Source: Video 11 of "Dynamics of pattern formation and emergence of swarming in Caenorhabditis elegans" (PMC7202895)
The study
The authors film C. elegans, from single animals to thousands together, on different bacterial lawns. They measure oxygen and worm speed, image fluorescent bacteria, and build a mathematical model, to ask how oxygen sensing, worm density and the bacterial food relate to group behaviour.

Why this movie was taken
It is one of a set made to compare lawns of two bacteria, E. coli OP50 (the usual laboratory food) and Pseudomonas aeruginosa PA14 (a pathogen that forms biofilm), at the scale of one animal. This file is the OP50 case: a single worm crawling on a lawn of GFP-labelled OP50. The movie is one greyscale panel. GFP marks the bacteria; no separate label for the worm is mentioned, so brightness on or beside its body should not be read simply as bacterial amount. The worm strain, frame interval, playback speed and magnification are not given, and no clock or scale bar is visible in the two frames checked.

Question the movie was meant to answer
How are the bacteria of an OP50 lawn distributed around a single worm while it moves, and does that distribution change over time?

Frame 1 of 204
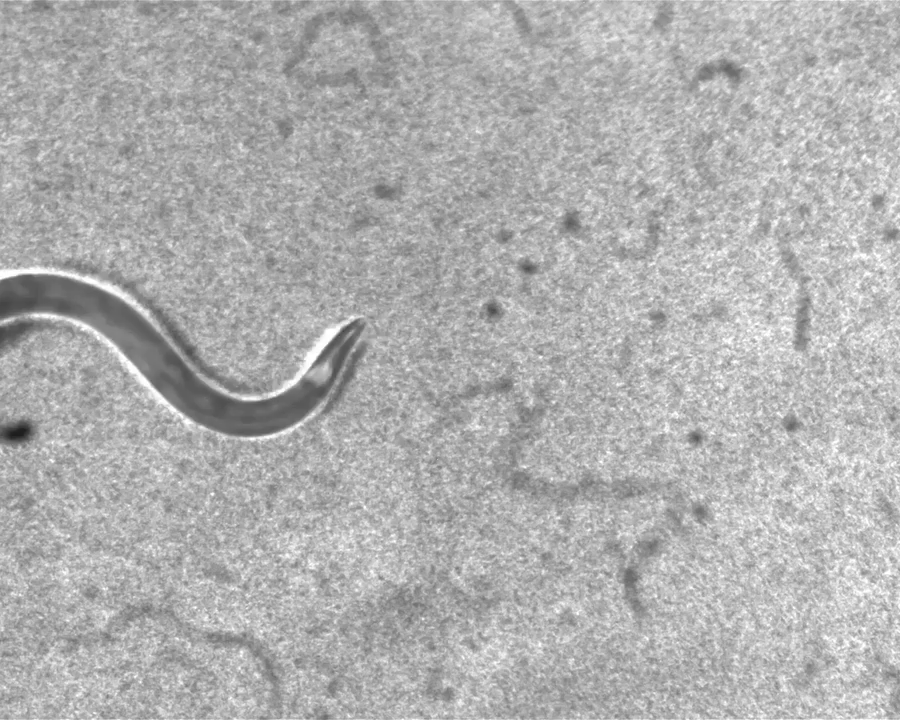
The system is a nematode crawling through its food. *C. elegans* bends its body in dorsoventral waves, pushing against the surface film and bacteria, while its muscular pharynx sucks in cells and crushes them in the grinder. The lawn is a living layer of OP50 that, in such cultures, also consumes oxygen and so shapes the cues worms sense. The movie asks whether one moving worm redistributes these bacteria; the biofilm-forming PA14 is the comparison.

At the start, OP50 forms a nearly continuous, finely grained carpet, but the worm is already disturbing it. Narrow low-GFP strips lie just outside the bright rim along one side of the rear body, at the bend behind it and beside the head, while a thick bright wedge fills the opposite side of the head. Beyond these strips there is no broad cleared zone. Faint, sinuous low-GFP lines farther off, narrower than this worm, are probably old tracks where bacteria were eaten or displaced, though dents in the agar could look similar. If so, the lawn does not refill them quickly.

The worm holds a crawling posture, with part of its body out of view. Its tapered end contains a bright patch just ahead of the dark gut region, possibly the pharyngeal bulb, but one frame cannot settle head versus tail. The bright rim along its flanks may be bacteria held in the surrounding water film or light bent by the body. Light bending explains the one-sided wedge and the strips beyond the rim less easily.

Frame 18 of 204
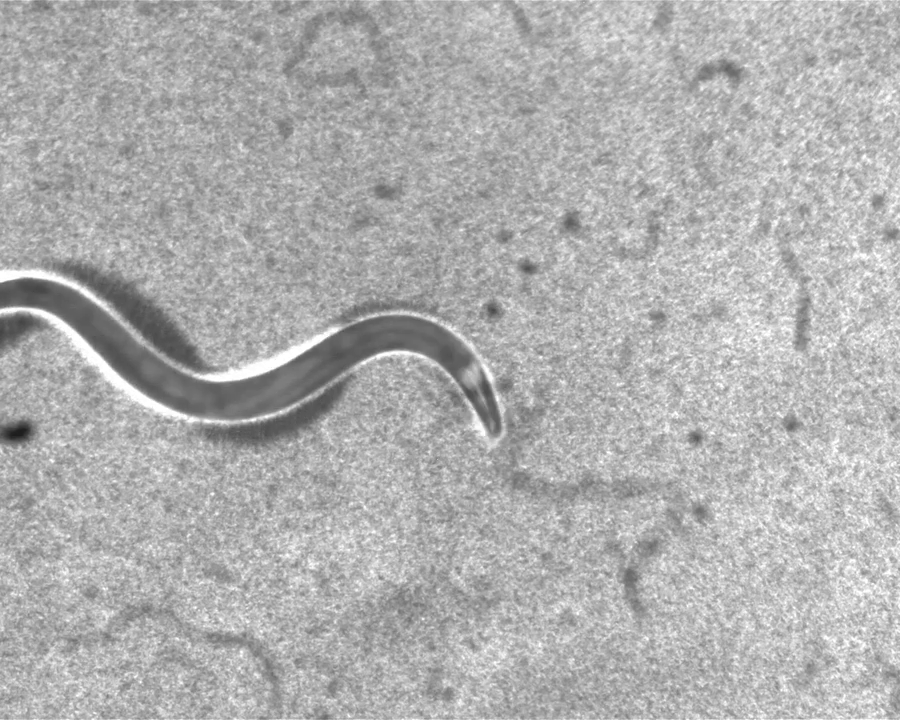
The worm is crawling forward and, as it does, moves OP50 aside. The tapered end leads, with the bright patch staying at a fixed distance behind its tip, so this is very probably the head and the patch the pharynx's terminal bulb; swallowing itself is not resolved. The head swings from one side to the other and starts a new bend that the body follows.

The body bends do not hold their place in the lawn but slip backward as the worm advances, so each slanted stretch of body slides sideways by roughly a third to half of its width. On the side each stretch leaves, a low-GFP swath widens steadily; on the side it pushes into, the bright rim thickens. The body is therefore probably ploughing bacteria out of one strip and piling them along the other flank.

Pushing is not the whole story. Outside the new bend, a narrow, finely streaked low-GFP strip opens beyond the rim, where the body has not been, and keeps losing signal while the body edge beside it stays still. The streaks point toward the worm. Bacteria there are probably being drawn in toward the flank, most likely by the curved water film that clings to the body. That strengthens the case for accumulation in the rim, though light bending may still add to it.

The swaths do not refill over this interval, and the lawn farther away is unchanged, so the disturbance is local.

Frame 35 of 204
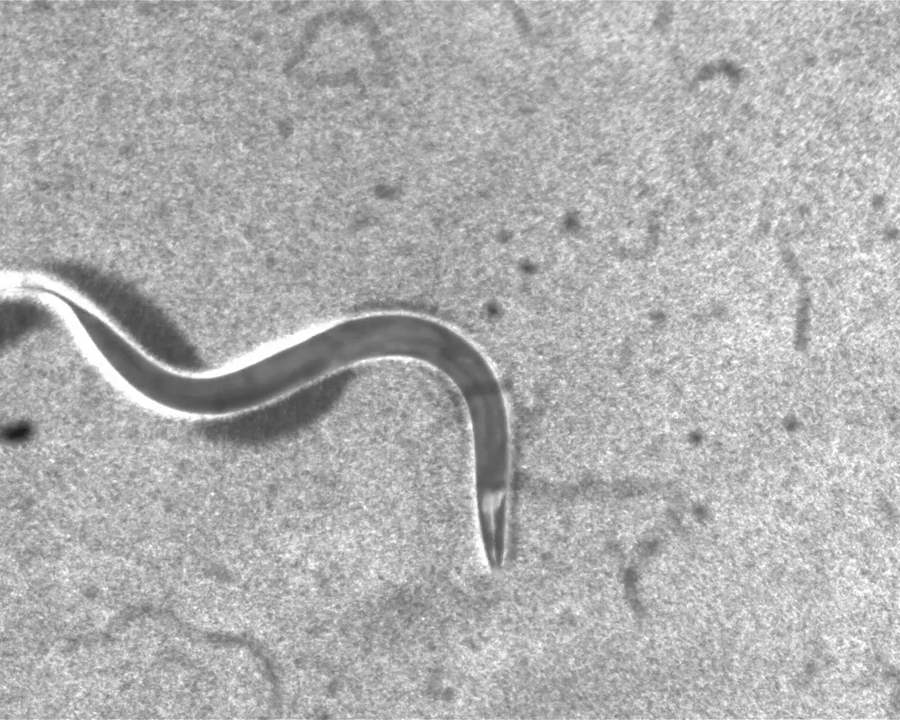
The worm keeps crawling forward, and its tail now enters view, tapering opposite the leading pharynx, which settles the head assignment. The head advances steadily and extends its turn into a deeper bend. The rest of the body threads through nearly the same curves, which slip backward only slightly compared with the head's advance. Body-wall muscle waves are therefore gaining good purchase on the surface, with the small remaining slip still widening the low-GFP swaths beside the mid-body and rear.

The tail gives the best evidence so far on the rim. As the body narrows, the bright flanks do not thin with it but broaden and nearly merge around the tail. Bacteria gathered along the sides are probably closing into the vacated space, perhaps drawn by the water film; light bending alone explains this less well, though the thin tail may still lie within. The head passes the end of an old low-GFP line without obviously changing course.

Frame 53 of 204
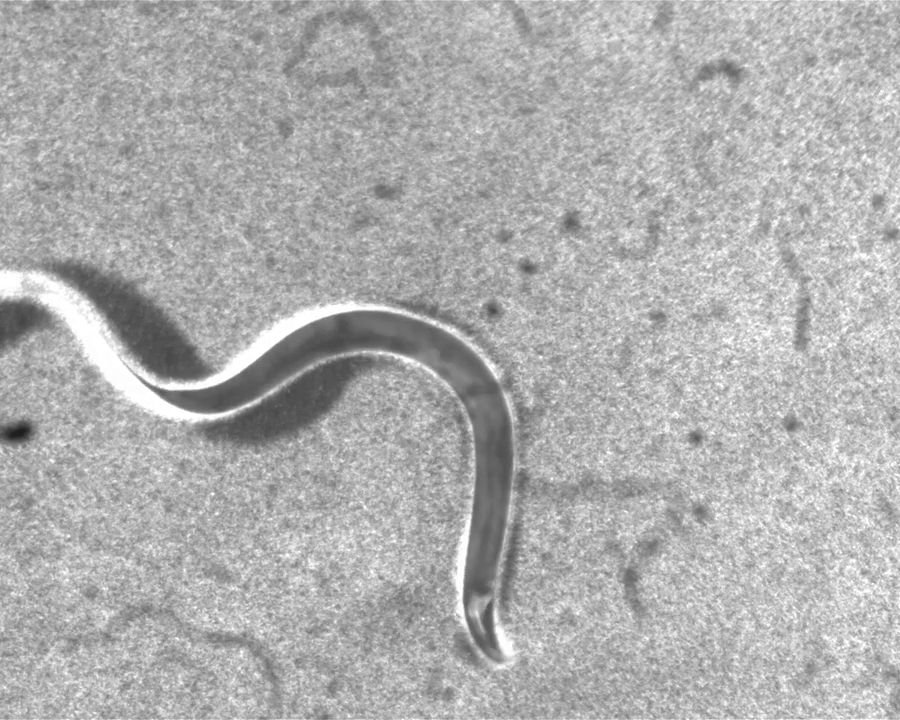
The worm is leaving a concentrated trail of OP50 behind it. As its tail slides forward along the body's path, the two bright flanks close together and stay in the lawn as a broad, grainy band. The band now extends well beyond the visible tail taper, so light bent by the body cannot account for most of it, although a fine tail tip may still be hidden at its front end. This is strong evidence that the rim contains gathered bacteria, probably carried in the water film and released as the body narrows and passes.

Body waves still slip slightly backward. At the mid-body crest the body pushes outward, and the thickening rim covers much of the streaked low-GFP strip that had opened outside it. A thinned strip can thus be refilled where the body shoves bacteria back into it. The swaths beside the trail, where nothing pushes, stay open, so bacteria neither grow nor flow back noticeably in this time. OP50 is therefore being redistributed into dense and depleted strips; how much is eaten remains unresolved.

Ahead, the head veers one way, then hooks sharply to the other side, beginning another bend.

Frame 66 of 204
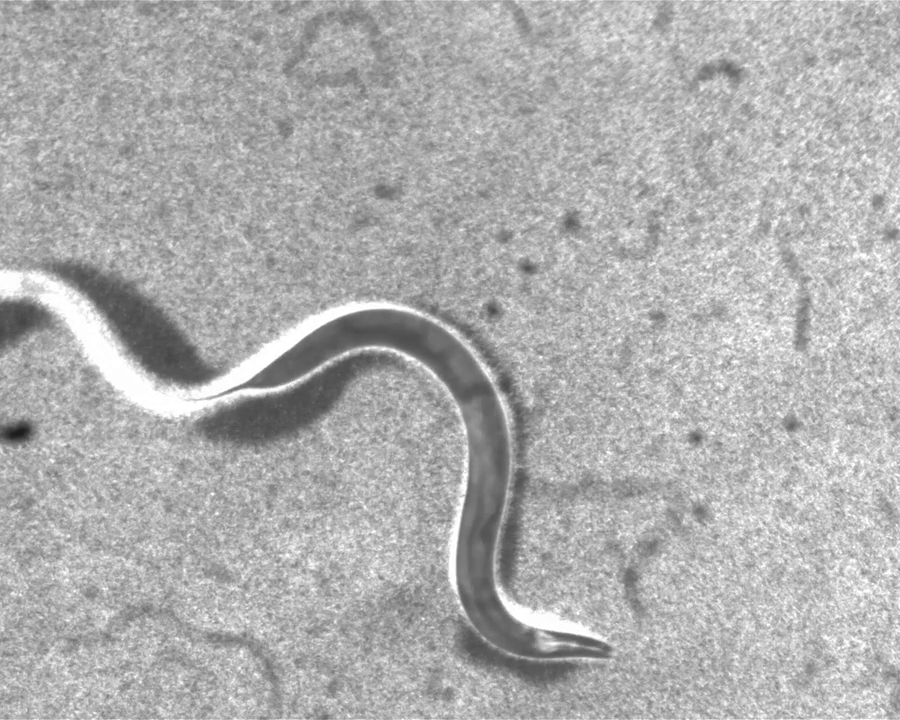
The worm is turning its head into a new bend, and the head itself now reshapes the lawn. The swing is uneven, with a quick sweep partway through the interval and then forward extension, as expected if head and neck muscles on the inside of the turn shorten. As the head sweeps sideways, a low-GFP swath opens on the outside of the bend and a thick bright wedge builds on the inside, the side it pushes into. Sideways pushing explains this pairing better than feeding, which would remove bacteria without piling them up, though swallowing may still occur unseen.

The tail has drawn forward and ends in a fine whip, which fits a hermaphrodite rather than a male with its blunt fan. The flanks have closed where the thicker tail lay earlier, lengthening the OP50 trail. The older stretch keeps its shape beside open swaths, so the deposited bacteria stay put on this timescale.

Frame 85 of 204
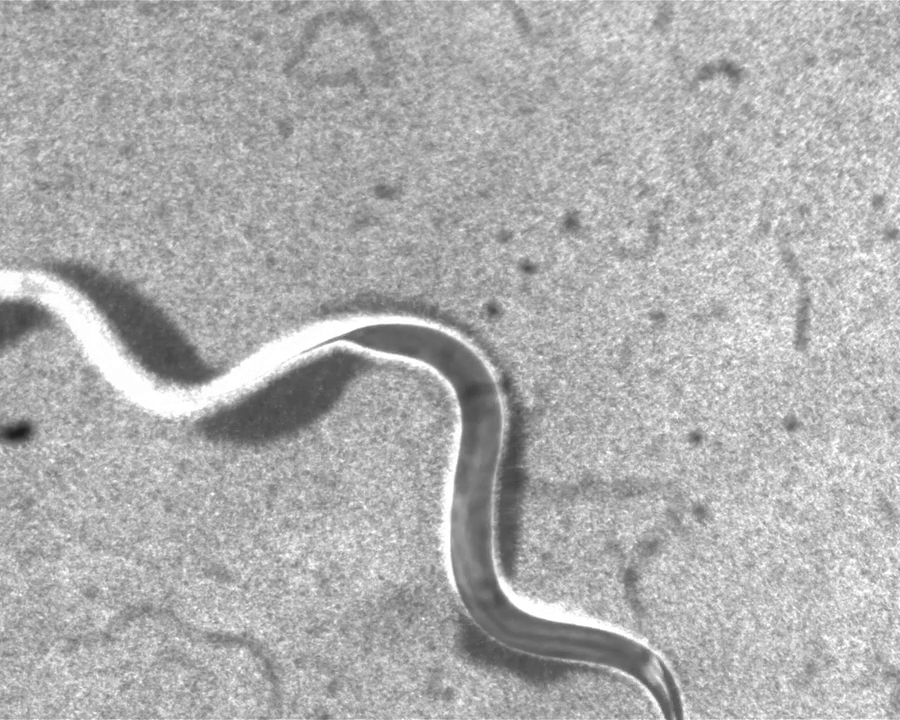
The worm sends a new, opposite bend down its body while the bends behind it keep nearly the same positions in the lawn. The head first extends, then curls the other way until its tip leaves view. The neck follows and slides past the OP50 wedge built during the last head swing. That wedge stays in place and lengthens along the new neck, so it is bacteria left in the lawn rather than a pile carried by the head.

The slip is small but reshapes the lawn: the crest and mid-body shift sideways, opening low-GFP swaths on their outer sides. Behind the tail, the flanks join the existing trail, and the older swaths hardly change. Redistribution therefore happens mainly while the body is passing.

A dark line crossing the body stays fixed as the worm slides forward, so it is probably an old track beneath a translucent animal. Brightness inside the worm thus partly reflects the lawn below.

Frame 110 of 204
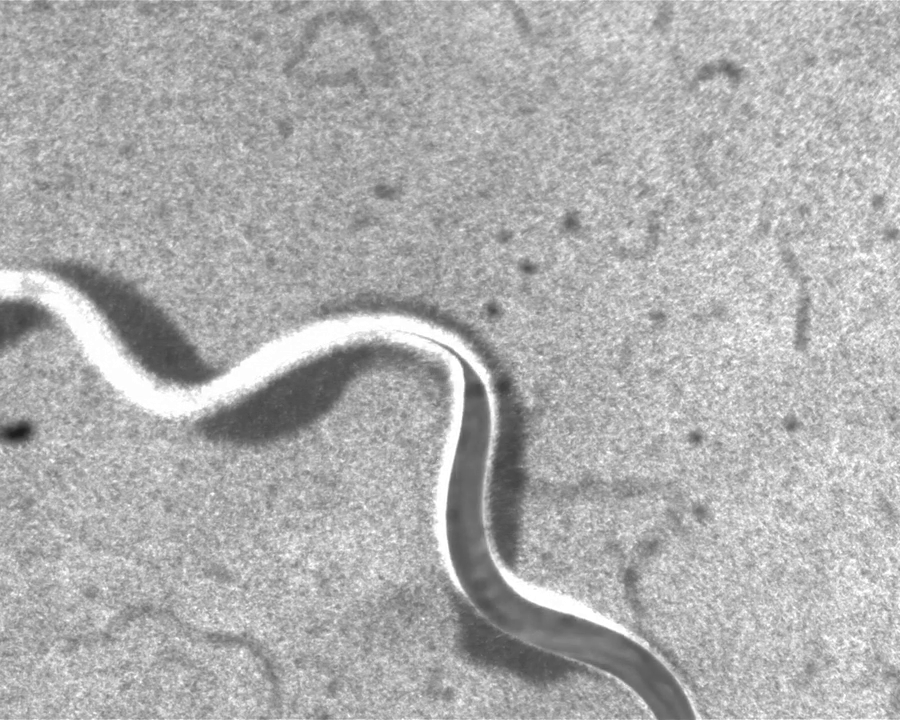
The worm keeps crawling forward along its established curves, and its narrowing rear is now turning the flanking OP50 into trail. The pharyngeal bulb leaves view, so feeding can no longer be assessed. As the tail rounds the crest, the two GFP-rich flanks close from behind until only a thin seam remains around the tail whip.

Low-GFP strips now lie on both sides of the crest, but they opened differently. The outer one was already there, uncovered when the body shifted inward before the tail arrived. The inner one widens now, as the inner flank follows the thinning tail inward by about a third of a full body width; near the top of the crest the outer flank's outer edge holds still. Bacteria on the inner side are therefore probably being drawn in with the retreating water film, although a sideways shift of the tail itself could contribute. Two-sided depletion alone does not prove such a pull, because the crest had swung first outward and then inward and could have ploughed both sides. Along the mid-body, slight slip still thickens the leading flank and widens the swath opposite.

Old dark marks remain visible inside the swath, so it is probably thinned rather than stripped bare, though dents in the agar could also persist there. The older trail barely changes, showing little spreading or refilling over this interval.

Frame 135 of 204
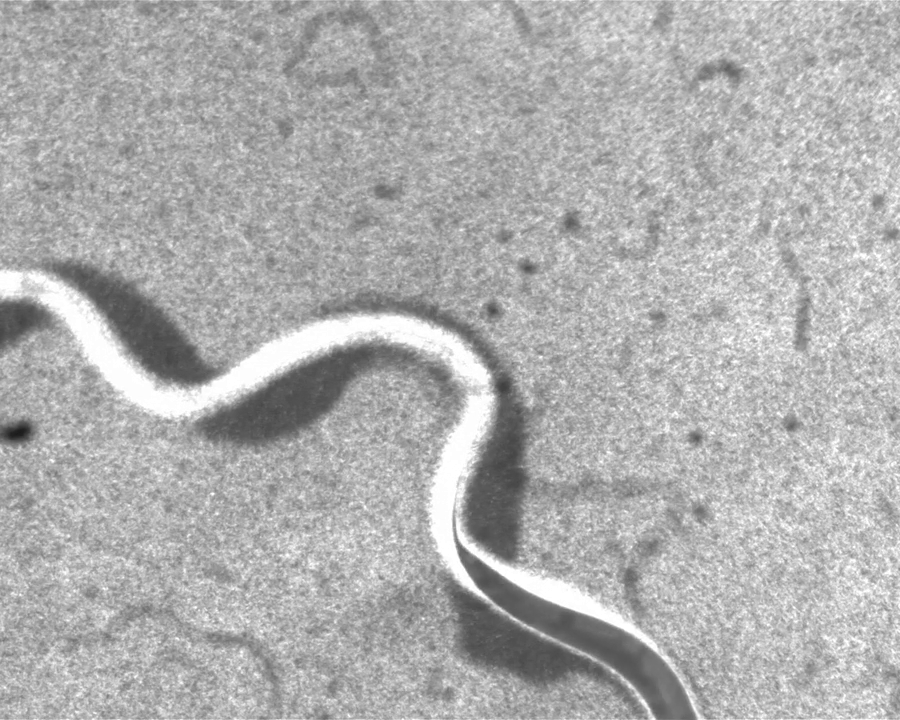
The worm keeps crawling forward, and its tail is laying down the OP50 gathered along both flanks of the long curve. The two flanks contribute unequally. The thick one, on the side the body had pushed into, hardly moves, while the thin one on the opposite side shifts inward as the tail narrows and joins it. The low-GFP swath on that side widens inward while its outer edge stays fixed, so this part of the widening comes from bacteria being pulled in as the body passes. Capillary pull from the shrinking water film is a likely cause, with some sideways tail slip possible.

At the next bend the thick flank lies on the opposite side of the body, as expected if alternating waves plough alternately.

The mark that crossed the body now shows as a faint notch in the fresh trail at the same spot, supporting a feature of the lawn or agar. The older trail and swaths show no visible refilling. GFP in the trail looks saturated, so the amount eaten cannot be judged.

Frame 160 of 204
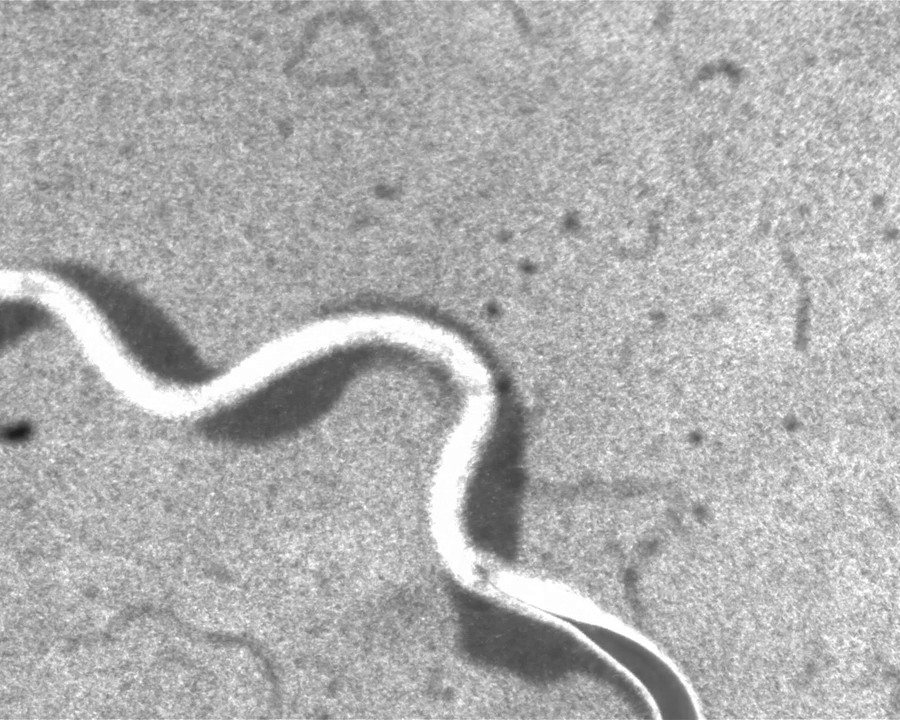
The worm has probably defecated as its tail rounded this bend. Early in the interval a small, ragged low-GFP patch abruptly breaks the flank on the inside of the turn, close to where the tail narrows toward its whip and the anus should lie. It shrinks as the flanks close, but a dim speck stays fixed in the trail while the tail moves on. In *C. elegans*, expulsion is a brief, rhythmic enteric muscle contraction, and gut contents made of crushed bacteria would carry little GFP. The anus is not resolved, however, and a local rupture of the bacteria-laden film could look similar.

Beyond this spot, the tail keeps drawing the flanks together as it slides forward. The thick flank's outer edge holds still, while the thin one on the opposite side moves inward and widens the swath behind it. This repeats the unequal closing of the previous bend with the sides swapped, as alternating body waves predict. The older trail and swaths are unchanged.

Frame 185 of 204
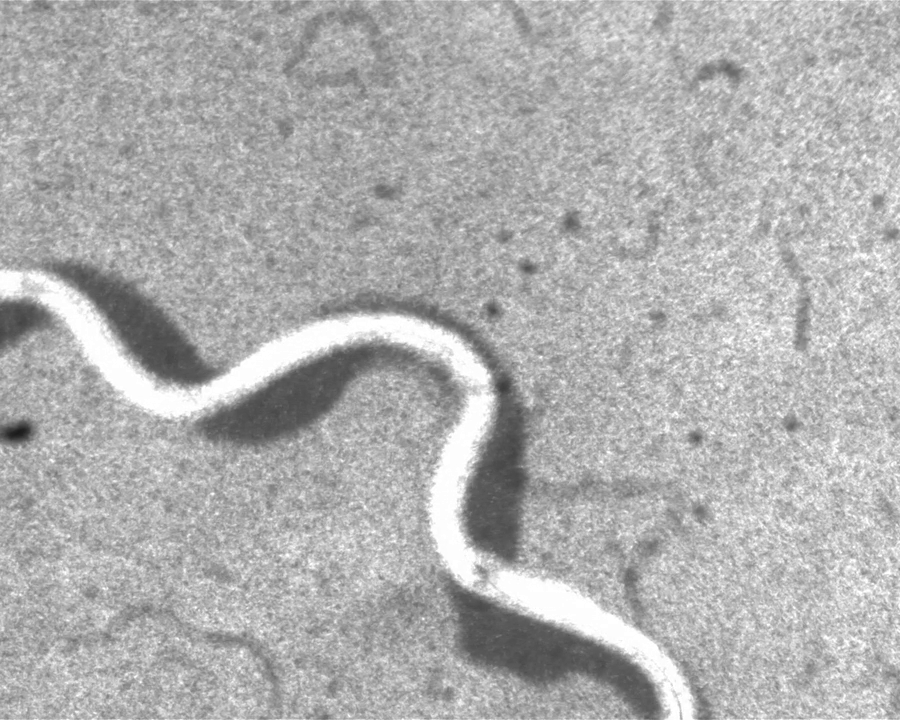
The worm has almost left view, its fine tail whip drawing the last visible stretch of flanking OP50 shut behind it. The closure advances steadily along the body's path, leaving only a thin seam at the margin. Along the straighter stretch, the thick flank again holds its outer edge while the thin flank moves inward and widens its swath.

At the next bend the inner flank comes in strongly, and the outer flank's edge also retreats a little. This partly reopens a faint low-GFP strip on the outside, one that had appeared as the head passed and was later covered when the body pushed outward. The sideways history of the body therefore sets where each strip lies, and the closing tail then draws bacteria in from both sides, unequally. Inward pull by the shrinking water film remains the likely cause of this last step, alongside sideways ploughing.

The dim speck at the suspected defecation site persists unchanged; this fits deposited gut contents, but a lasting gap in the bacteria would look the same.

The older trail, swaths and faint tracks also keep their shape. Without the body there to push or pull them, OP50 cells show no visible flow or regrowth into the depleted strips on this timescale.

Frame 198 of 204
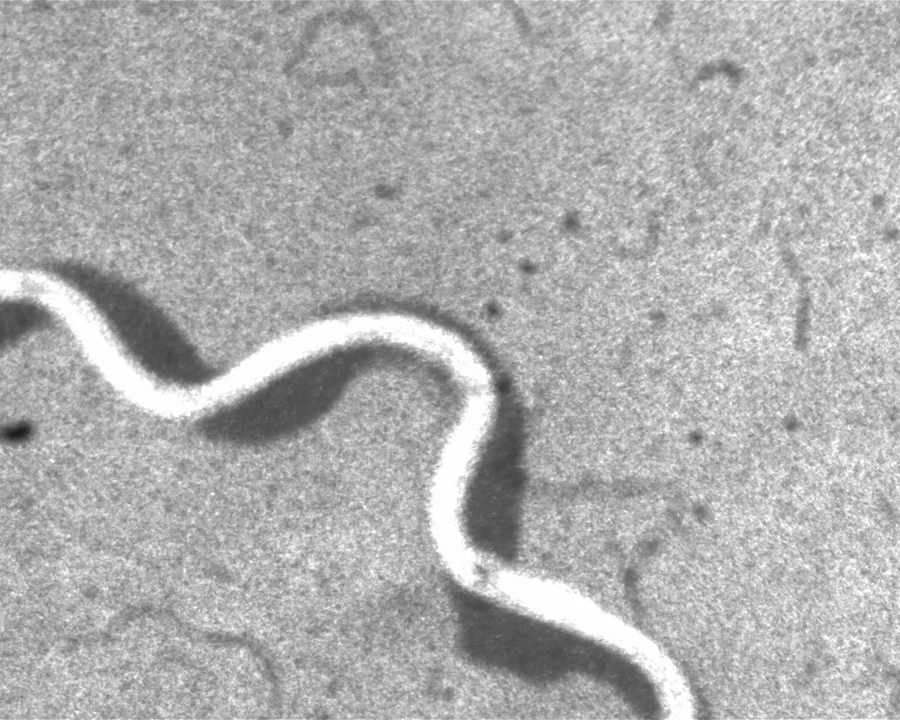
The worm has now left view, and the OP50 it gathered remains as a single dense band. The last thin seam around the tail whip closes at the margin, completing the merger of the two flanks along the visible path. The closed band lies where no body remains, so its GFP must come largely from bacteria, although saturation still hides how many there are.

Otherwise the lawn does not visibly change. The band neither spreads nor breaks up, the low-GFP swaths keep their edges, and the dim speck at the suspected defecation site stays put. Earlier changes therefore depended on the passing body and its closing water film, not on continuing bacterial flow or growth. OP50 cells are probably held by packing and a thin surface film once the worm has gone. One passage thus leaves a patchy lawn with dense and thinned strips, at least for this short, uncalibrated interval; longer-term refilling is not tested.

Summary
A crawling *C. elegans* rearranges its food mechanically. Body-wall muscles send bends backward along the animal, and the surrounding OP50 film both supports the body and gives way to it. Timing is by frame only, as no clock is shown.

At frame 1 the lawn was nearly even except for narrow thinned strips already lying beside the worm. By frame 18 slight backward slip was ploughing bacteria from one side of each slanted body stretch and piling them on the other, while a streaked strip opened outside the new bend where the body had not been, as if bacteria were being drawn in. From about frame 35 the tail narrowed and the GFP-rich flanks began to close behind it, leaving a dense trail by frame 53. The head added its own wedge at frame 66, and a new bend followed by frame 85. As the tail passed (frames 110–185), the flanks followed it inward, which suggests that the water film also pulled bacteria in, probably by capillarity. The worm left view by frame 198. The trail and swaths then stayed put, without visible flow or refilling.

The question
The movie answers this clearly for one short passage, but only partly overall. OP50 begins as a fairly uniform carpet away from the worm (frame 1). Around the moving worm it becomes bright flanks beside thinned swaths (frames 18–85), then one dense band flanked by those swaths (frames 110–198). The change is local: lawn farther away looks the same throughout. Strips refill only where the body pushes bacteria back (outside the crest by frame 53, outside the last bend by frame 160). Frame 198 shows most directly that the band is bacterial, because no body remains there. Saturated GFP prevents any count of bacteria moved or eaten, and recovery is not followed. One worm on OP50 cannot show how PA14 would differ. In the companion movie at the centre of a PA14 biofilm the worm leaves a fainter, blurrier trail of bright and dim patches, but exposure and display may differ, so the contrast cannot be compared directly.

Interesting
1. Bacteria appear to be drawn toward the worm as well as pushed. A streaked strip opens beyond the body's reach (frames 6–18), and thin flanks follow the narrowing tail and widen swaths (frames 110–185). Capillary pull is likely (moderate confidence), with tail slip an alternative only for the second. Varying lawn wetness or adding surfactant, with tracer beads and unsaturated imaging, would test this.

2. A ragged low-GFP patch appears abruptly beside the tail base at frames 137–138 and leaves a lasting speck. It may be defecation, leaving gut contents poor in intact bacteria (low to moderate confidence); elsewhere the grinder leaves essentially no intact *E. coli* in the gut of healthy young worms (PMC3738498). Film rupture could look similar. Simultaneous brightfield imaging of the enteric contraction, or defecation-defective mutants, would decide.

3. The faint winding lines present at frame 1 have no dense band beside them, unlike the fresh trail, and are narrower than this worm. If they are old tracks, bands may disperse or be eaten while depletion persists; smaller worms or agar dents could also explain them (low confidence). Filming one trail for hours, with and without worms, would separate these.

